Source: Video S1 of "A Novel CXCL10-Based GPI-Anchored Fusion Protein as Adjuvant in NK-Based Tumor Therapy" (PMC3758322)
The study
The authors build proteins that join a chemokine head (CXCL10, ligand of the receptor CXCR3) to the mucin stalk of CX3CL1 and a GPI membrane anchor. They test whether these purified proteins, added to cells, affect the behaviour of CXCR3+ leukocytes.

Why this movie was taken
It shows examples of the laminar flow assay. Resting primary human microvascular endothelial cells (fetal foreskin) form a monolayer in a channel slide, treated for 1 h with either soluble recombinant CXCL10 or CXCL10-mucin-GPI (in the matching figure 0.34 nM, with soluble CXCL10 1000-fold higher). Cells of the human NK line YT are then perfused over them at 1 dyn/cm2, 37°C, on an inverted video microscope. No fluorescent marker is mentioned. Playback is real-time, but after 10 or 20 s each clip jumps to the end of its 5 min observation period. The film includes text cards; the order and layout of the two conditions, the flow direction and the scale are not given in the text.

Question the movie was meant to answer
How do flowing NK cells behave over the endothelial layer under each treatment, and does this differ between the start and end of observation?

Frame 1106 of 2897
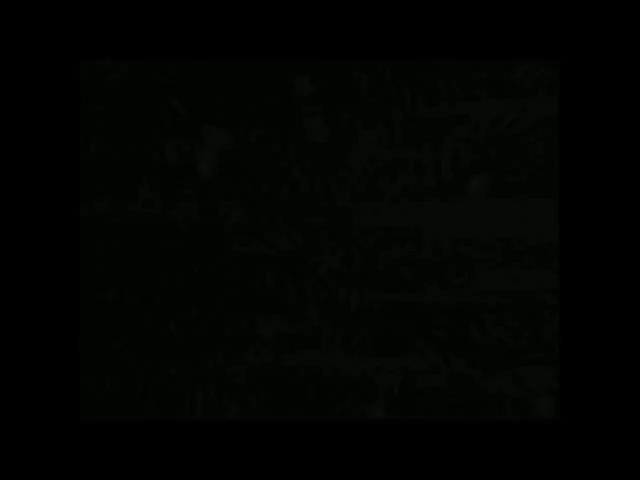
Two cell populations meet here: a sheet of resting microvascular endothelium, treated in this first experiment with soluble CXCL10, and YT natural killer cells carried over it at 1 dyn/cm2. To stop, a leukocyte must form bonds fast enough to resist drag. In other vascular beds, selectins or mucin-like molecules slow the cell, then a surface-held chemokine signals through its G-protein-coupled receptor, here CXCR3, and activates integrins for firm arrest. Resting endothelium normally offers few inflammatory adhesion molecules, and soluble CXCL10 can be held only by surface sugars or CXCR3.

Under this treatment the YT cells only pass. Their streaks cross the sheet about as often in the excerpt marked "after 5 minutes" as at the start, yet in neither, roughly 10 s each, does any cell brake, creep or stop. The sheet stays continuous, its nuclei pointing many ways. The few compact, refractile bodies still faintly visible as this excerpt fades out hold the same places at the start and after 5 minutes. They are therefore probably rounded endothelial cells or debris in the layer; even if one were an attached YT cell, it was there from the start. Cells clearly arrive, so the missing step is the grip, which soluble CXCL10 probably cannot supply by itself.

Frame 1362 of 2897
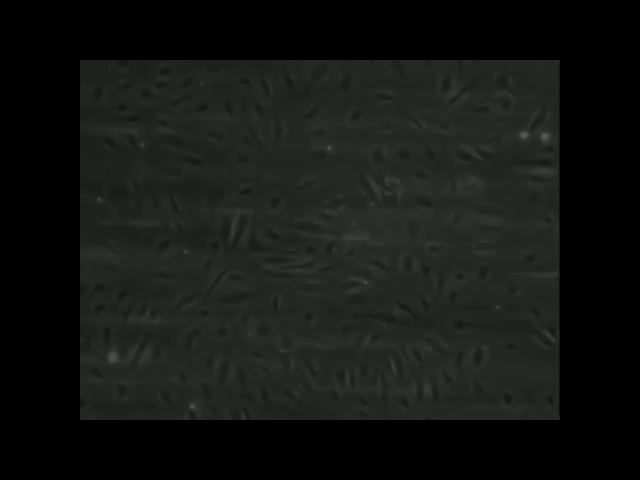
The endothelium now carries CXCL10-mucin-GPI, and this is a different monolayer from the one treated with soluble CXCL10, over which no YT cell was seen to stop. The GPI anchor should insert the fusion protein into the endothelial membrane, with its mucin stalk holding the chemokine head out into the stream. The endothelial cells form a broadly continuous sheet, their dark oval centres, probably nuclear regions, pointing in many directions. That fits a layer grown without flow: in other endothelia, alignment takes many hours of stronger shear.

YT cells are already passing over it. Faint streaks share one axis, as expected when cells in the faster fluid above the wall move during one exposure. Against them, a few compact, sharper bodies, including a close pair, are probably YT cells slowed or held at the surface, where drag meets possible mucin or chemokine bonds. A slow cell and an arrested one look alike in a single image. This is probably the start of the observation, so the sparse cells give a baseline; a treatment effect would require some to stay put or accumulate, which did not happen with soluble CXCL10.

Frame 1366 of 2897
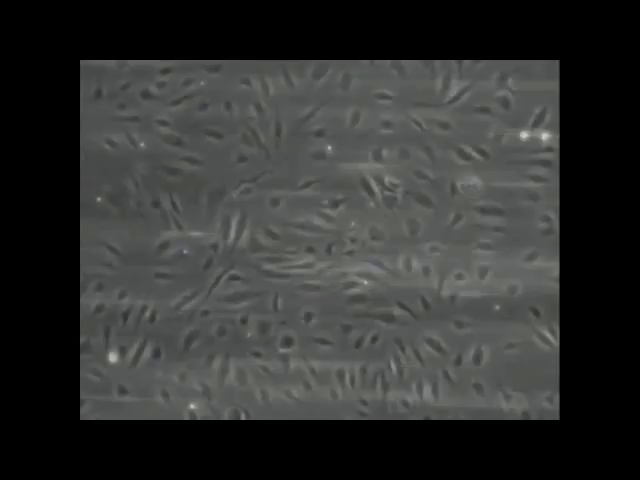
At least some of the compact bodies on the CXCL10-mucin-GPI-treated endothelium are resisting the stream. The close pair and the larger single body, probably YT cells, keep their places relative to the endothelial nuclei, while the streaks left by passing cells shift to new paths, so flow continues. The interval is probably only 0.1 to 0.2 s, but at 1 dyn/cm2 an unattached cell skimming the wall should travel several cell diameters in that time. Free flow is therefore unlikely for these bodies, and bonds to the surface probably carry the drag. Slow rolling at a few micrometres per second would not show yet, so firm, integrin-mediated arrest remains unproven. The smaller bright points also stay put and may be debris.

The endothelial sheet now looks continuous, with no cells visibly retracting; its greater clarity is only the fade-in. The many passing cells suggest that most YT cells are not captured at this probable starting point.

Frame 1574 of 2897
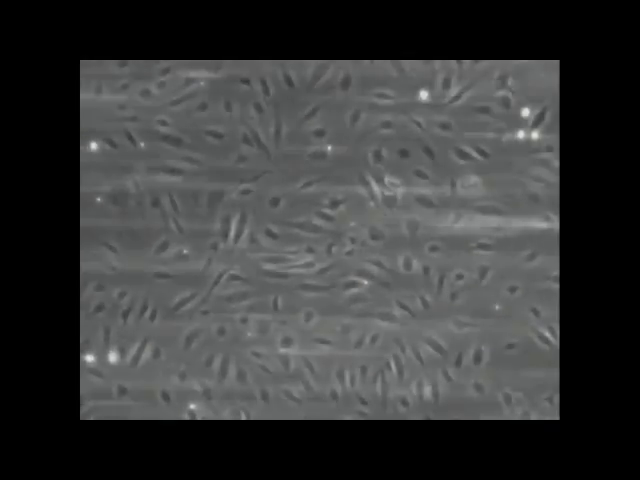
YT cells are now being captured on the CXCL10-mucin-GPI-treated endothelium, but most are only slowed, not firmly arrested. Compact cells rise from about three to seven in roughly 7 s, while streaks of fast-passing cells continue. One cell of the earlier pair creeps about a cell diameter toward its neighbour, then nearly halts beside it. Newly caught cells elsewhere also creep, and all drift the same way, downstream. One of them brakes to a near halt over about 3 s, then slips four to five diameters in about a third of a second, visible as a smear between its two resting places, and slows again near the downstream edge; it is therefore probably one cell and not a replacement. This stop-and-go fits a few short-lived bonds breaking and re-forming under drag. Mucin or CXCL10–CXCR3 contacts may supply them, but the movie cannot tell which.

The pair's earlier apparent hold was slow movement seen too briefly. The larger single cell still holds its place and is the best candidate for arrest. The endothelium does not visibly change, so capture needs no visible remodelling.

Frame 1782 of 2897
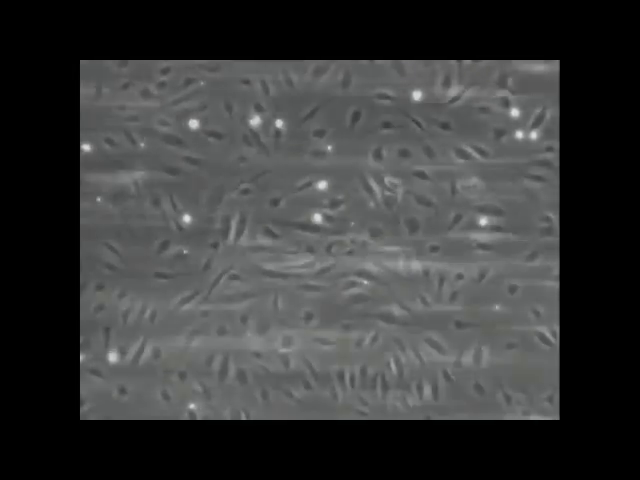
The CXCL10-mucin-GPI-treated endothelium keeps recruiting YT cells, and captured cells nearly double, from seven to thirteen, in another 7 s of flow. Catches outnumber losses: one creeping cell is carried out at the downstream edge. Letting go need not be final. One new cell holds for about a second, another cell sweeps close past it and stops some ten diameters downstream, and then the first lets go as well and is probably recaught beyond the second within half a second. That pace suggests a released cell stays near the wall, where it can bind again. The new cells all settle over the same half of the sheet, three of them in a row along the flow, so adhesion may be patchy, or near-wall cells may follow favoured paths.

Holding strength varies. The pair is now almost stationary and the larger single cell remains fixed. A newcomer near the middle of the sheet creeps about a cell diameter over roughly a second, then nearly stops, while others keep creeping the same way. Such braking fits bonds accumulating, perhaps helped by CXCR3-triggered integrin activation, which can act within seconds in T cells (PMC11271479); mucin contacts alone could also do it. Fast streaks persist, so many cells still escape capture. The endothelium shows no visible change.

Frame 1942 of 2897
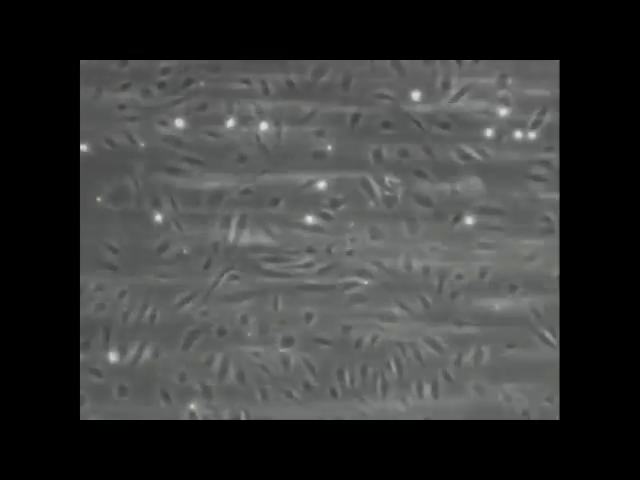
Most captured YT cells on the CXCL10-mucin-GPI-treated endothelium now hold or slow further. Thirteen have become fourteen in some 5 s: none clearly detaches, and one is newly caught downstream of the pair in the last second. Capture is therefore slower than before, though this could be chance.

In a loose row of three, each cell moves fastest in the first second, then brakes to a slow creep, as expected if bonds accumulate or integrins activate. Braking is not universal: one cell lower down keeps creeping about two and a half diameters, several micrometres per second if YT cells are 12–15 µm wide, so its bonds probably still break and re-form. The pair and the larger single cell hardly move, consistent with near-arrest.

Thirteen of the fourteen captured cells lie over one half of the sheet, although passing streaks are about equally frequent over both. Uneven delivery therefore explains this poorly and patchy adhesion better, with the reservation that the streaks mix cells at several heights and only those skimming the wall can bind.

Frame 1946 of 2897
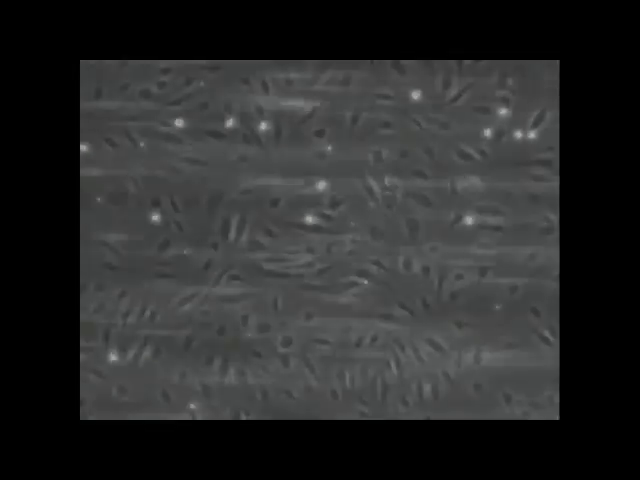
All fourteen captured YT cells stay on the CXCL10-mucin-GPI-treated endothelium over this interval of probably under 0.2 s, while the streaks of passing cells move to new paths. Thirteen hold within about a tenth of a diameter, so their bonds still carry the drag. The cell lower down that had been creeping steps about a third of a diameter the same way, faster than its earlier average. A bond probably broke and let it slip before another caught, although compression could bunch slow movement into one jump.

The dimming is a fade, so this opening excerpt probably ends here, with captured cells up from about three to fourteen in some 20 s. Capture therefore needs neither minutes of contact nor visible endothelial change. It also contrasts with soluble CXCL10, where no cell was captured in a 10 s opening excerpt. Whether slow cells become firmly arrested, and whether CXCL10 signalling or the mucin stalk holds them, remains open until the end-of-period clip.

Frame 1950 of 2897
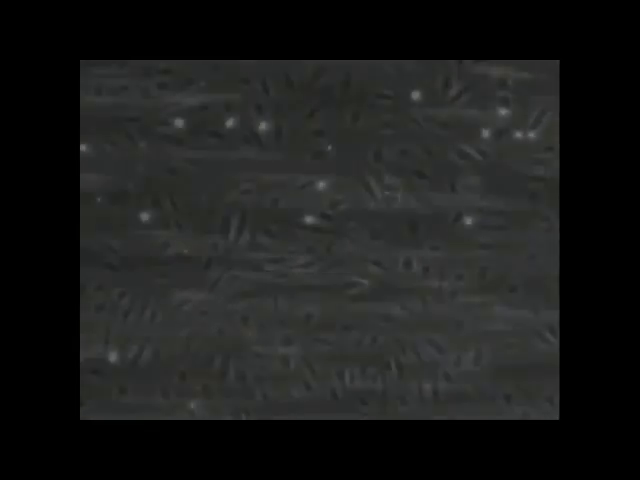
All fourteen captured YT cells remain on the CXCL10-mucin-GPI-treated endothelium over another interval of probably under 0.2 s, but the same cell that has been creeping in the middle of the sheet, well downstream, now slips forward by nearly a cell diameter. If YT cells are 12–15 µm wide, that is many tens of micrometres per second, far above its own slow creep before, yet still several-fold below what I would expect of an unattached cell near the wall. Its bonds probably broke and re-formed, or too few held to stop it, though compression during the fade could exaggerate a single step.

The newly caught cell just downstream of the pair moves perhaps a fifth of a diameter the same way, so it too is probably not yet firmly held. The pair and most others barely shift while streaks of passing cells change. Capture and firm arrest are thus separate outcomes here, and neighbouring cells under the same treatment differ in holding strength. The endothelium is too dim to judge.

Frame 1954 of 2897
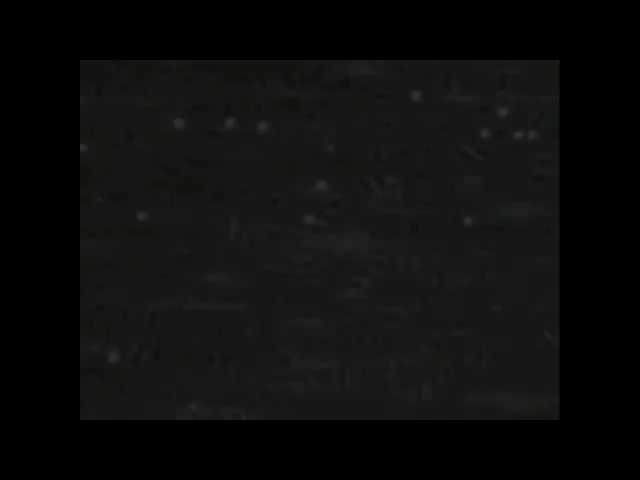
The captured YT cells are still resisting flow on the CXCL10-mucin-GPI-treated endothelium: all fourteen remain after another interval of probably under 0.2 s, while streaks of passing cells appear on new paths. The well-downstream cell in the middle of the sheet that just slipped nearly a diameter now advances only about a quarter of a diameter the same way. It is therefore braking rather than washing off, which supports the idea that lost bonds were replaced within a fraction of a second, although the fade makes such small steps uncertain. Too little time has passed to tell mucin or CXCL10–CXCR3 tethering from integrin engagement.

The other cells, including the pair, shift by no more than a small fraction of a diameter. A faint round body appears over the sparsely occupied half of the sheet, but it could be a passing cell, so I do not count it as a capture. The endothelium is now too dark to assess.

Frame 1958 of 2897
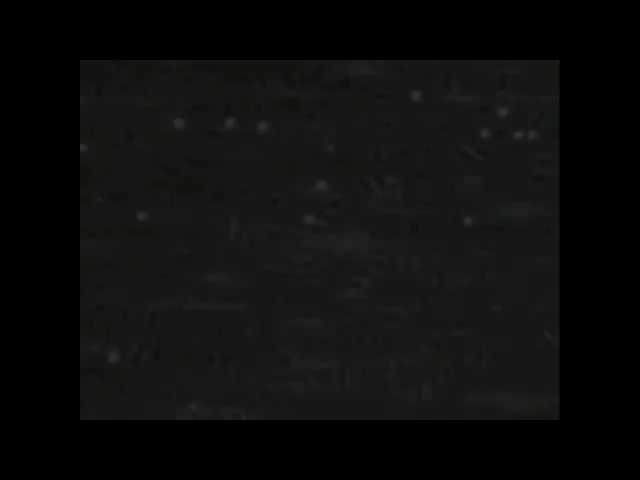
No new capture, slip or detachment of YT cells can be shown here. All fourteen captured cells keep their places on the CXCL10-mucin-GPI-treated endothelium, including the pair and the well-downstream cell that had just slipped. However, the streaks of passing cells also stay on the same paths, which cells in moving fluid should not do, so the fade has probably carried over the previous image. This stillness therefore says nothing about whether bonds are holding, and it does not show that the well-downstream cell has arrested.

For the same reason, the faint round body over the sparsely occupied half of the sheet is still not a confirmed capture, although it remains in place. My earlier reading of rapid bond replacement in the slipping cell now looks weaker, because its apparent braking came during the same fade.

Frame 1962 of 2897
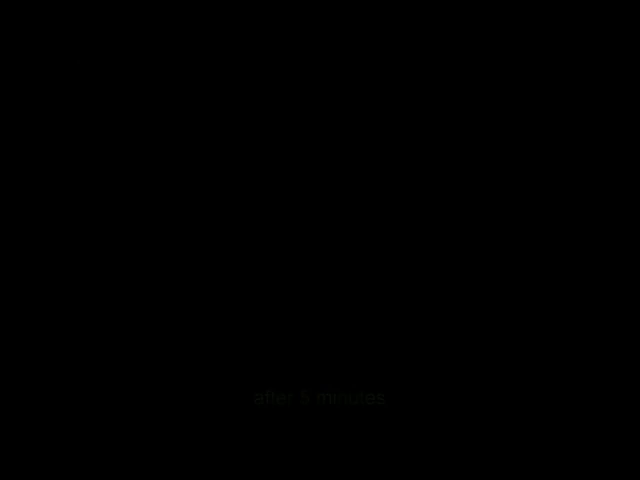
The YT cells and endothelium are out of view here, so the loss of all fourteen captured cells is a cut and not detachment. The card now fading in, "after 5 minutes", supports reading the preceding excerpt as the start of observation on CXCL10-mucin-GPI-treated endothelium. Several minutes of flow will now be skipped.

What happens in that gap can only be inferred from the end state. Capture went from about three cells to fourteen in roughly 20 s. If that pace held with no losses, well over a hundred would be held by 5 minutes. Far fewer would suggest that cells let go, creep out of view, or are caught more slowly as binding sites fill or the cell supply changes. With soluble CXCL10, the same gap added no captured cells. Individual cells cannot be followed across the cut, so even a crowded sheet would not show that these fourteen stayed; cells holding still in the next clip would support firm arrest.

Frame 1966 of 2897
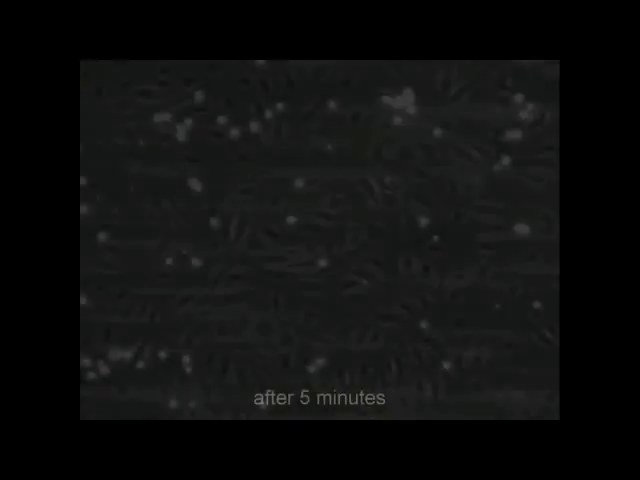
The CXCL10-mucin-GPI-treated endothelium holds far more YT cells near the end of the 5 min: roughly 50 to 60, allowing for overlap in clumps, against fourteen in the opening excerpt. Net recruitment therefore continued, but at perhaps a quarter of its initial pace and well short of my straight-line projection. Some cells probably detached or crept out of view, or fewer were caught as sites filled or supply fell.

The YT cells now include tight clumps as well as singles. Captured cells may be snagging others from the stream or slowing those that creep into them, though clumps could also have arrived preformed. Cells now occupy all sides of the sheet, if unevenly, so the earlier one-sided pattern was not a lasting limit on adhesion.

Faint streaks suggest flow continues, and the dim endothelium shows no obvious gaps. Firm arrest still depends on whether these cells hold their places. The contrast with soluble CXCL10 is already plain: no YT cells had accumulated there at the same stage.

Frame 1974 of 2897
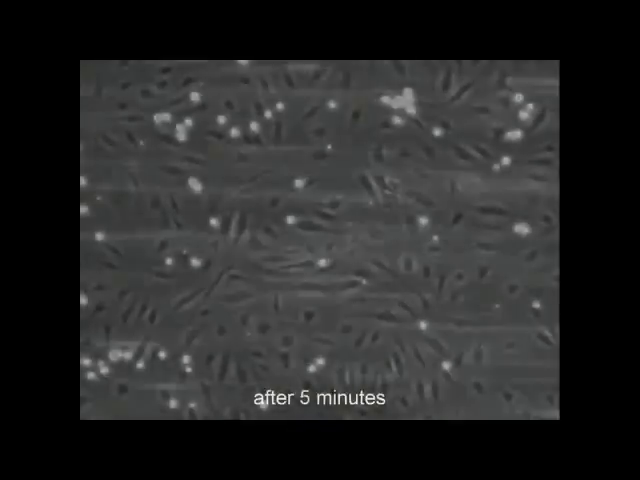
The YT cells late in perfusion over CXCL10-mucin-GPI-treated endothelium mostly hold against drag: nearly all of the roughly 60 captured cells, single or clumped, keep their places relative to endothelial nuclei over probably 0.3 s, while streaks of passing cells take new paths. Flow therefore continues and bonds carry the load, although creep of a few micrometres per second would barely show, so firm arrest is still unproven.

Holding remains uneven. One single cell near the sheet's edge advances steadily by almost half a diameter, perhaps 15–20 µm/s if YT cells are 12–15 µm wide, and another creeps a shorter way in the same direction. That fits bonds breaking and re-forming, so some cells are still rolling or newly caught. At the very edge, one cell appears to jump more than a diameter, though a second cell may have replaced it.

The endothelium, now clear, is continuous, with nuclei still pointing many ways, so recruitment happened without visible retraction or realignment.

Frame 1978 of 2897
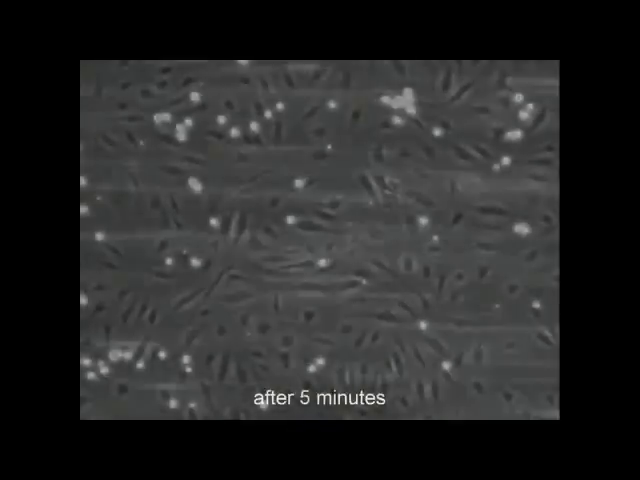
No capture, slip or release of YT cells can be read from this interval. All of the roughly 60 captured cells, including the clumps and the single cells that had just been creeping, keep their places on the CXCL10-mucin-GPI-treated endothelium, but the streaks of passing cells also stay on exactly the same paths. Cells carried at 1 dyn/cm2 could not do that, so the image is probably repeated rather than the flow stopped, and the stillness says nothing about bond strength.

The evidence that bonds carry the drag late in perfusion therefore still rests on the previous interval, when streaks changed while most cells held. Held images also make elapsed time less certain, so my 15–20 µm/s for the creeping cell near the sheet's edge is only a rough estimate. Firm arrest remains unproven, and the endothelium gives no new information.

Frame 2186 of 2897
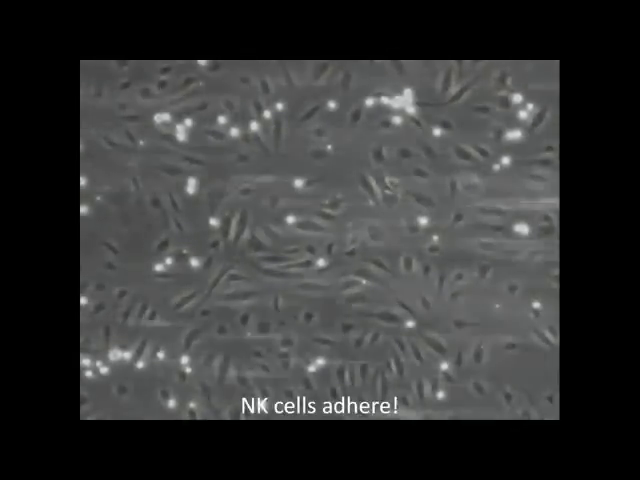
Most YT cells captured on the CXCL10-mucin-GPI-treated endothelium are now firmly arrested. Over 7 s, about four in five shift less than a tenth of a diameter, below roughly 0.2 µm/s if cells are 12–15 µm wide, while passing cells still streak by. That resolves my earlier doubt for these cells and fits the authors' caption "NK cells adhere!" Integrins need not be involved: membrane-bound CX3CL1 can hold receptor-bearing cells at 1.5 dyn/cm2 by presenting its chemokine head on a stalk (PMC4265755), so CXCL10–CXCR3 or mucin bonds might suffice here.

A minority keeps exchanging. Three cells are gained: one brakes near the sheet's edge, one stops just downstream of the large clump, and one runs in past an arrested cell, slows abruptly, meets the next one, works around it and creeps on. Two are lost: one creeps out at the downstream edge, and another speeds up from a creep, then lets go and is swept away within a fraction of a second. Capture and loss thus nearly balance here. A doublet pivots while barely advancing, as if tethered on one side. The endothelium remains continuous.

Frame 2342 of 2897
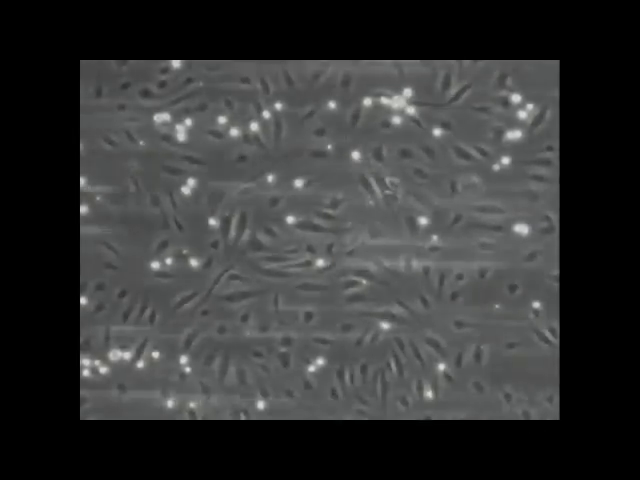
Most YT cells remain firmly arrested on the CXCL10-mucin-GPI-treated endothelium for another 5 s, but a minority shows that being slow is not the same as being secure. A lone creeping cell in the lower half moves about a quarter of a diameter per second at first, then in faster bursts that average two to three times that, as if bonds now break faster than they form. Another cell nearby creeps about one diameter downstream.

Capture continues, and one case suggests how. A fast-passing cell runs into the upstream side of an arrested cell and a moment later lies just downstream of it, slowed to a steady creep of about a third of a diameter per second. The contact probably took away its speed and pressed it to the surface. Another newcomer, below the large clump, holds briefly and then speeds up, so braking does not always follow capture. A cell near the lower edge was only hidden by the caption; it was already held there before and is not a new capture.

The doublet pivots further while its upper cell holds, supporting one-sided tethering. The large clump loosens and may have lost a cell; no single cell clearly detaches. Endothelial continuity is unchanged.

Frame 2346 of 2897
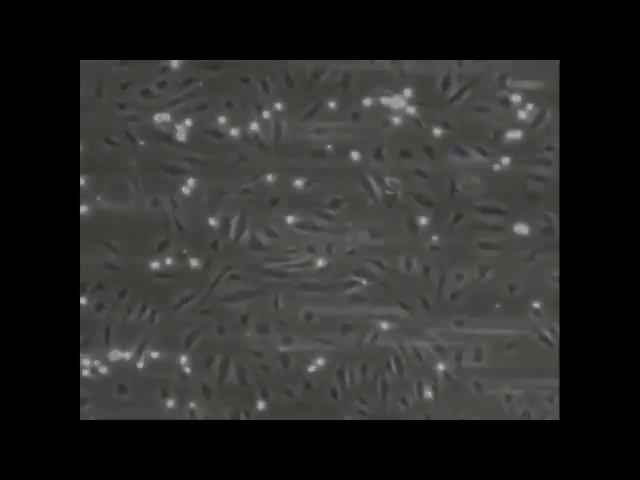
The captured YT cells keep carrying the drag on the CXCL10-mucin-GPI-treated endothelium. All singles and clumps, roughly 60 cells, are still present after probably under 0.2 s, while streaks of passing cells take new paths, so the flow has not stopped and the image is not simply repeated. None is clearly caught or released. Two or three singles in the lower half may step about a tenth of a diameter, which would fit continued creep, but that is at the limit of what the fade and compression allow. The interval is too short to test whether the lone creeping cell is still speeding up.

The darkening is a fade, so this late excerpt is probably ending. Its lasting result is mostly firm arrest with a small mobile minority, on an endothelium with no visible gaps or realignment. Whether that arrest depends on CXCL10–CXCR3 signalling, the mucin stalk or both cannot be read from this condition alone.

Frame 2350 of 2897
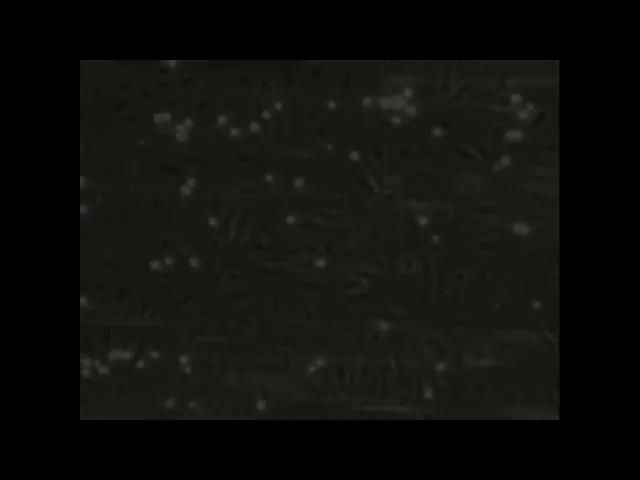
The captured YT cells still withstand the flow on the CXCL10-mucin-GPI-treated endothelium. Roughly 60 remain as the same singles, doublets and clumps after another interval of probably under 0.2 s, and none is clearly caught or released. Streaks of passing cells again lie on new paths, so the cells are holding against a moving stream.

One cell at the upper edge of the sheet may slip about a third of a diameter, which would fit a bond breaking before others take the load, but it is cut off by the edge and the fade blurs its outline. The possible small steps in the lower half do not continue measurably, so my earlier suggestion of creep there gains no support.

The endothelium is now too dark to judge. Nothing here changes the late result of mostly firm arrest, or separates CXCR3 signalling from mucin bonding.

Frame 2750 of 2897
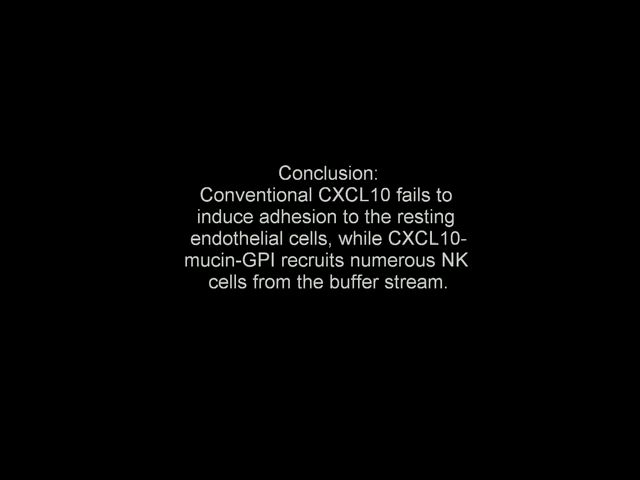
The YT cells and endothelium are out of view here, so nothing more can be read about capture or release; the sixty or so cells disappear in a cut. The closing card gives the authors' conclusion: conventional CXCL10 fails to make NK cells adhere to resting endothelium, while CXCL10-mucin-GPI recruits many from the stream. Both halves match what the movie showed. On soluble CXCL10 no YT cell slowed or stopped, at the start or after 5 minutes; on the fusion protein, about three captured cells became roughly 60, mostly firmly arrested. Somewhat fewer cells streamed past in the soluble condition, by roughly a quarter at the start, which is too small a gap to explain none against dozens.

Presentation therefore probably matters more than dose, since soluble CXCL10 was given at 1000-fold higher concentration in the matching figure. Chemokine left in solution, or weakly held on surface sugars, probably gives a passing cell no load-bearing grip, whereas a membrane-anchored, stalked head could tether it and signal through CXCR3. In CX3CL1, the source of this stalk, shortening or deglycosylating it weakens capture under flow (PMC4265755). Separating head, stalk and anchor here would need constructs lacking each part, and CXCR3 or integrin blockade.

